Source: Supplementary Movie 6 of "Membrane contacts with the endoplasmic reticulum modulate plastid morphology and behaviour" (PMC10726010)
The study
The authors made stable transgenic Arabidopsis thaliana lines with fluorescent markers for plastids and the ER. They use time-lapse confocal imaging to examine how plastids, and the thin stroma-filled tubules they can extend (stromules), behave in relation to the ER.

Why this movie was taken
It follows a chloroplast with a stromule in living cells of what appears to be the triple transgenic line. BnCLIP1-eGFP (bright green) is a putative lipase fusion that labels small puncta on the plastid envelope, used as a candidate membrane contact site marker. Stroma-targeted YFP highlights plastid stroma and stromules; its signal can overlap the green and red channels. RFP-HDEL (red) labels the ER lumen. Chlorophyll is false-coloured blue. Three stacked panels, as judged from the frames: top, green and blue; middle, red and blue; bottom, merge. The series covers 300 s; there is no printed clock, and the file contains repeated frames. Scale bar 5 µm. The tissue is not stated for this movie.

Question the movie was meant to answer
How do the stromule, including the parts with and without a BnCLIP1-eGFP punctum, and the neighbouring ER behave relative to each other over time?

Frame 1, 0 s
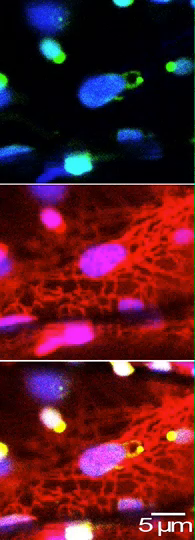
A chloroplast in a living Arabidopsis cell sits in the thin layer of cortical cytoplasm, embedded in the ER. Its double envelope encloses chlorophyll-bearing thylakoids and stroma, and it can draw out stromules, thin envelope-bound tubules that carry stroma but no chlorophyll. The ER is a continuous membrane network, which in plant cells is known to be remodelled constantly, largely by myosin moving along actin. Plastids import lipid precursors from the ER, so sites where the two membranes are held close are expected. BnCLIP1-eGFP puncta are candidates for such sites, and the movie asks whether the stromule and ER move together, and whether a punctum matters.

At the start the central chloroplast, about 7 µm long, already has a stromule: from one end a chlorophyll-free tubule curves into a small loop, with a bright BnCLIP1 punctum on its far side. A second, shorter projection lies beside it. RFP-HDEL shows polygonal ER meshes around the chloroplast and denser, aligned tubules running away from its stromule-bearing end, so the loop lies among ER tubules. That proximity is compatible with tethering but does not show it; coordinated movement would be stronger evidence. Several neighbouring plastids carry one large bright BnCLIP1 spot at a pole, probably the same kind of envelope domain.

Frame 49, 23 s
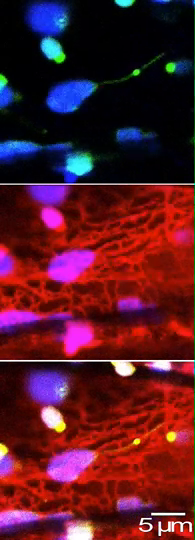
The stromule opens from a loop into a straight tubule, and is then stretched as the chloroplast body moves away from it. Its distal part first swings clear of the loop and lengthens beyond the BnCLIP1 punctum, mostly around 8-11 s, while two limbs still join punctum and body. The short second projection shrinks back. The body drifts backward, then jumps about 2 µm in the last 4 s, leaving one thin strand about 11 µm long. The other limb has probably merged or retracted.

The punctum moves only about 1 µm while the body moves 4-5 µm, and the chloroplast pole becomes tapered, as expected if the distal stromule is held and pulled taut. Myosin pulling the tip along actin could also account for the early extension. RFP-HDEL shows the ER opening into longer, parallel tubules that run with the stromule. Their shared direction fits coupling, perhaps at the punctum, but a common actin track could align both.

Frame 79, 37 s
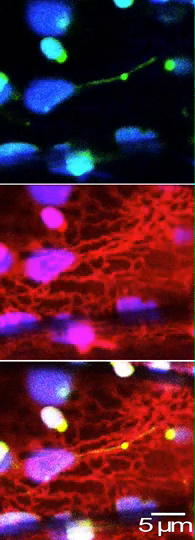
The chloroplast body resumes its retreat, and its stromule first stretches, then is drawn partly after it. The body hardly moves until about 28 s, then travels roughly 3 µm by 37 s, while most neighbouring plastids stay put, so this is not drift of the whole field. Until 32 s the BnCLIP1 punctum and the tip stay nearly in place and the tubule between body and punctum lengthens by about 1 µm. By 35 s punctum and tip have shifted together by a little over 1 µm toward the body, leaving the stromule nearly straight and about 13 µm long.

That hold-then-give behaviour suggests a distal restraint that yields or is itself carried along. Because the stretch beyond the punctum moves with it, the punctum cannot be singled out as the anchor. RFP-HDEL shows the ER tubules gathering into a tighter strand along the proximal stromule and a crowded mesh near its tip. Such parallel rearrangement fits ER-stromule coupling, although shared actomyosin pulling remains possible.

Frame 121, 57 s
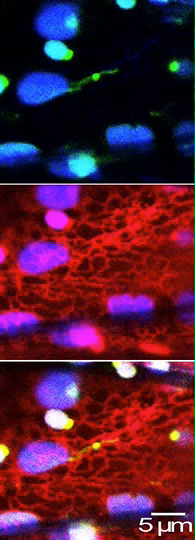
The stromule now retracts, and it does so in two steps that separate the tip from the BnCLIP1 punctum. From 37 to 44 s the tip withdraws about 2 µm while the punctum stays almost still, so only the segment beyond it shortens. Meanwhile the chloroplast edges forward and its pole stays tapered, and the proximal tubule bows, suggesting falling tension. After about 47 s the body backs away again and punctum and tip travel toward it together, the punctum by roughly 4 µm in 10 s. The stromule shrinks from about 13 to 8 µm, its membrane and stroma probably returning to the body.

A second BnCLIP1 punctum, entering ahead of another plastid near the cell border, travels about 5 µm in much the same direction between 37 and 54 s. At 51-54 s it is drawn out into a bar about 2.5 µm long, end to end with a straight ER strand more than 10 µm long, and as that strand disperses by 57-60 s it rounds up and springs back about 1 µm. This looks like ER and plastid membrane pulled along one line, through contact or a shared actin track.

Along the main stromule RFP-HDEL shows the ER bundle crowding, then opening into meshes, while a thick strand persists beyond the withdrawn tip. ER alignment therefore does not require a stromule alongside. The hold at 37-44 s hints at a restraint near the main punctum, but the later slide shows that it is released or mobile.

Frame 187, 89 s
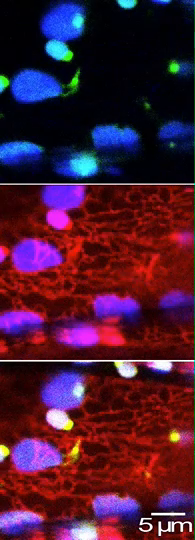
The stromule keeps shortening, from about 8 to 4-5 µm, and turns as it does so, and the ER beside it changes shape in step. From 63 to 78 s retraction is slow and the tip curls into a hook beyond the BnCLIP1 punctum. By 89 s the hook is gone, the short tubule bends sharply away from its old course, and its base has opened into two limbs, as in the loop at the start. The punctum ends about 3 µm closer to its start-point on the body side, while the chloroplast retreats only about 1 µm, so the tubule is being taken back rather than merely carried.

The thick ER strand beyond the tip disperses into meshes by about 63-68 s, but a dense ER band stays along the stromule, bends near its hook and contracts to a short, similarly oriented rod by 89 s. This is compatible with local coupling, although stromal YFP bleed-through may add to the rod and shared actin could steer both. The punctum moves with the tubule, so it is no fixed anchor.

Farther away, the second BnCLIP1 punctum proves to sit on another stromule, a faint tubule from the plastid near the cell border. Its tip also curls into a hook at about 60-78 s, so the curling of both tips may reflect a change in the surrounding cytoplasm rather than an event at one punctum. A branched ER focus becomes prominent around this second stromule's distal part from 78 s.

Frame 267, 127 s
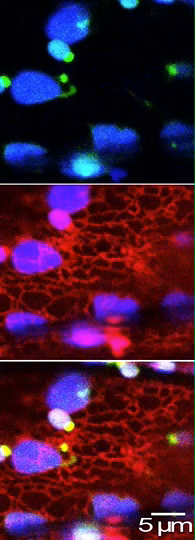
The stromule finishes its main retraction and folds up at the chloroplast pole. At 97-103 s it is a small closed loop, and it then opens into a hook with a pointed bend. The segment beyond the BnCLIP1 punctum disappears by about 102 s, probably drawn back or folded in. The punctum, now at or near the tubule's free end, swings 1-2 µm and then drifts less than 1 µm. The chloroplast barely moves, so the slack, curved tubule is probably under little tension. Its bend changes shape more than the punctum moves, which is compatible with restraint near the punctum but could simply mean that pulling has stopped.

RFP-HDEL shows the dense ER rod splitting into strands around 95 s, then forming an irregular mesh beside the shortened stromule. Farther from the plastid, elongated ER tubules give way to more polygonal meshes, so much of this remodelling is not driven by stromule movement.

The second stromule behaves differently. Its BnCLIP1 punctum stays within about 1 µm, but the part beyond the punctum straightens and lengthens from about 1.5 to 3 µm. The ER focus loosens and re-forms as it shifts the same way, and its densest part stays within about 1 µm of that tip, while its distance from the punctum grows to 2-3 µm. If the ER holds this stromule, it probably holds the punctum-free tip.

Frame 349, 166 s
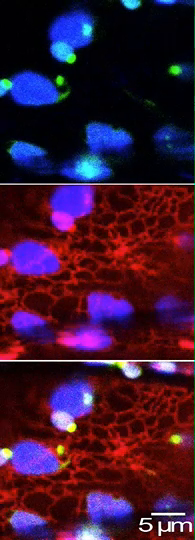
The short stromule is now a slack, flexible arm, and the BnCLIP1 punctum at or near its free end swings without pulling the chloroplast along. From 127 to about 150 s the punctum moves 2-3 µm back over the chloroplast pole while the tubule bows into a wider arc. By 160 s it has swung most of the way out again. This mobility weakens the earlier suggestion of a restraint near the punctum. RFP-HDEL shows polygonal ER around the hook, with no aligned band following the arc, but a small ER-rich spot stays at the punctum through the swing. An attachment to mobile ER is therefore possible, unless marker overlap explains the spot.

Farther away, the second stromule keeps lengthening beyond its nearly still BnCLIP1 punctum, to about 5 µm by 140-150 s. The ER focus re-forms as a branched cluster 2-3 µm nearer the chloroplast, in the direction the tip has advanced. It remains 1-2 µm from the tip but about 5 µm from the punctum, and ER strands run from it alongside the tubule. Extension here again belongs to the part without a punctum, led either by moving ER or by actomyosin acting on both.

Beyond a dark band, probably a cell border, bright RFP-HDEL rods about 6-7 µm long glide past. Their size fits ER bodies, which are spindles of 5-10 µm (PMC8549183), probably carried by actomyosin streaming while the nearby plastids barely move.

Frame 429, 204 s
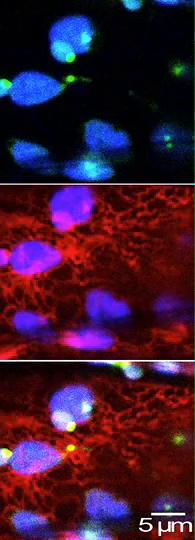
The stromule re-extends, and the part without the BnCLIP1 punctum leads. Between 166 and 179 s the bend of the slack hook is drawn out into a straight tubule reaching 5-6 µm from the chloroplast pole, while the punctum stays beside its base, moves less than 1 µm and shows no visible link to the new tip. The tip then withdraws 1-2 µm, edges out again near 195 s and draws back once more. By about 200 s the punctum lies on the straightened tubule, with a short extension beyond it. The pole becomes tapered, suggesting renewed pull. Extension therefore needs no punctum at the tip; pulling by actomyosin or moving ER is plausible.

RFP-HDEL shows ER strands aligning with the tubule at 179 s, then a dense ER patch gathering around its base and punctum by 192-198 s. At 192-195 s a thick ER cord runs from this patch past the tip to the ER focus farther out, just as the tip edges outward, which again fits local coupling. The cord and focus then disperse by 204 s.

The second stromule bends its punctum-free part into that same focus. At 186-195 s the curved distal part lies along the focus, which is drawn out in the same direction, and at 198 s its tip is within 1 µm of the densest ER. The tip then withdraws, leaving about 3 µm beyond the punctum at 204 s, as the focus breaks up.

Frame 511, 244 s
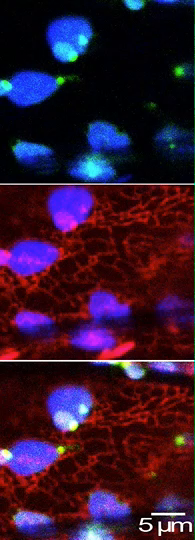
The stromule shortens again and the BnCLIP1 punctum returns to the chloroplast, while the part beyond it stays out. By 217 s the tip has withdrawn about 2 µm. The punctum shifts by less than 1 µm until 237 s, then moves over 1 µm to the tapered pole by 244 s. The tip stays nearly in place, exposing about 2-3 µm of tubule beyond the punctum. The proximal tubule was probably reabsorbed as a folded distal part straightened, though the punctum may have slid along the envelope. The punctum is therefore unlikely to be the anchor here; a hold elsewhere on the tubule remains possible.

RFP-HDEL shows the dense ER at the stromule base opening into polygonal meshes by about 217-224 s, before the punctum moves in. RFP-HDEL at the punctum itself falls by about a third between 209 and 217 s while BnCLIP1 stays bright, so much of the earlier signal there was ER rather than bleed-through. ER crowding does not track the punctum closely.

Farther away, the second stromule is drawn back past 1.5 µm beyond its nearly stationary punctum. A compact ER focus re-forms at its tip at 212 s and travels inward with it, less than 1 µm away, until about 230 s. ER and tip therefore keep company in retraction as well as extension. An ER body passes a neighbouring plastid, then slows and pivots; the plastid barely moves.

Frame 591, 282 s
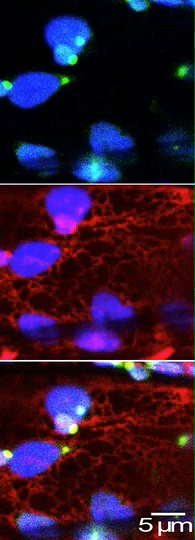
The stromule is nearly fully drawn in, and the remaining loss comes from the part beyond the BnCLIP1 punctum. From 244 to 263 s the punctum stays at the pole and eases outward about 0.5 µm, while the tip hardly moves. The tip then withdraws, leaving about 1 µm of tubule beyond the punctum. Some of the outward shift matches small movement of the chloroplast itself, so this is probably a relaxed stub rather than a pulled one.

RFP-HDEL shows the ER in front of the stromule changing from wide polygons to a finer, irregular mesh without extending the tubule. Nearby, a small stroma-rich plastid, separate from the start, now overlaps or presses against a larger chloroplast. ER strands already run away from this pair at 244 s and gather into straight cables by 269-282 s, close to the small plastid's own BnCLIP1 punctum. That punctum moves only about 0.3 µm, so the cables do not visibly pull it. They could be ER coupling there or simply ER following actin tracks past a crowded site.

The second stromule is reduced to a faint spot, and both it and the ER focus beside it fade after 269 s. Loss of focus and steady bleaching of RFP-HDEL could dim them without any loss of contact, so this stays unresolved.

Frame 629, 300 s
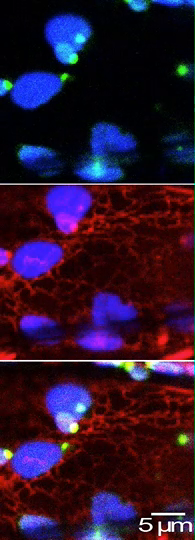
The chloroplast ends the series almost without a stromule. Its BnCLIP1 punctum sits against the pole, with at most about 1 µm of faint stub beyond it. The body and punctum shift by only about 0.5 µm or less, so little pull appears to act on the envelope now.

RFP-HDEL shows that the ER keeps remodelling beside this quiet plastid. The straight strands beside the small plastid and the larger chloroplast it overlaps break into a ladder-like mesh from about 285 s, while the small plastid and its punctum stay put, so those strands were probably not holding it under tension. The ER in front of the stub opens into wider, fainter polygons by 294-300 s. RFP-HDEL has faded to roughly half its starting level, probably by bleaching, so the faintness should not be read as loss of ER. Across the cell border, ER bodies still shift slowly.

Over the whole movie, stromule and ER often aligned and rearranged together, but loosely and locally. The main punctum was mobile and the part without one could lead. In the second stromule the punctum stayed nearly still while its punctum-free tip advanced and withdrew beside an ER focus. A punctum therefore does not seem necessary for extension; transient tethering and shared actomyosin forces both remain possible.

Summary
A chloroplast can extend its envelope and stroma as a stromule through cortical cytoplasm filled with ER, so both organelles share the same crowded space and probably the same actomyosin. At 0 s the stromule was a loop bearing a BnCLIP1 punctum. Between about 6 and 37 s its distal part lengthened and the chloroplast backed away, drawing it into a nearly straight tubule about 13 µm long beside aligned ER. From 37 s the tip withdrew first, then tip and punctum travelled inward, leaving about 8 µm at 57 s and a small loop, then a hook, by 127 s. The slack hook swung until about 166 s, re-extended to 5-6 µm by 179 s with its punctum-free part leading, and was almost gone by 300 s. A second, fainter stromule from a plastid near the cell border entered around 30-40 s; beyond its own punctum it grew to about 5 µm by 150 s and was mostly drawn back by 220 s. RFP-HDEL shows ER strands bundling beside the long stromule, then opening into polygons. Similar remodelling elsewhere shows that the ER does not depend on stromules. RFP-HDEL fades by about half, probably by bleaching.

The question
The movie answers this partly. For the main stromule, ER alignment was clearest at 11-57 s, 78-89 s and 179-198 s, but loose: an ER strand outlasted the withdrawn tip at 57 s, no aligned band followed the arc of the swinging hook, and ER opened at 217-224 s before the punctum moved in. The second stromule gives the closest match. At 51-54 s its punctum was stretched end to end with a straight ER strand and recoiled as that strand dispersed. From about 108 to 195 s an ER focus shifted outward as its punctum-free tip did, mostly within 1-2 µm, while the punctum stayed nearly still, latterly 3-6 µm away; at 212-230 s a re-formed focus moved back with the tip, under 1 µm away. So ER can accompany parts with and without a punctum. Both stromules extended with a punctum-free part leading, so a punctum seems unnecessary for extension. Transient contact and shared actin tracks remain indistinguishable.

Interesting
First, the chloroplast body's retreat did much of the stretching (11-37 s). Its opposite pole came within 1 µm of a small plastid at 34-37 s, drew away by about 2 µm, and closed on it by about 65 s, when the retreat slowed sharply. Stromules may form partly by body movement against a distal hold, with neighbours limiting travel. I am fairly confident of the first part, but the second is a guess. Actin imaging, myosin inhibition and laser cutting of the stromule could test this.

Second, several small, stroma-rich plastids keep one large BnCLIP1 punctum at a pole throughout. This may be a stable envelope domain, though overexpression could create it; patches of two other envelope proteins, thought to be overexpression artefacts, land on stromule or body by chance (PMC5995270). Native-level tagging and FRAP would help. One such plastid, separate at 0 s, later overlaps a larger chloroplast, either touching or stacked. Z-stacks would decide.

Third, probable ER bodies glide past nearly still plastids (127-166 s, 214-244 s), suggesting selective transport. Identity is moderately sure; an ER-body marker such as PYK10 and myosin mutants could test it.

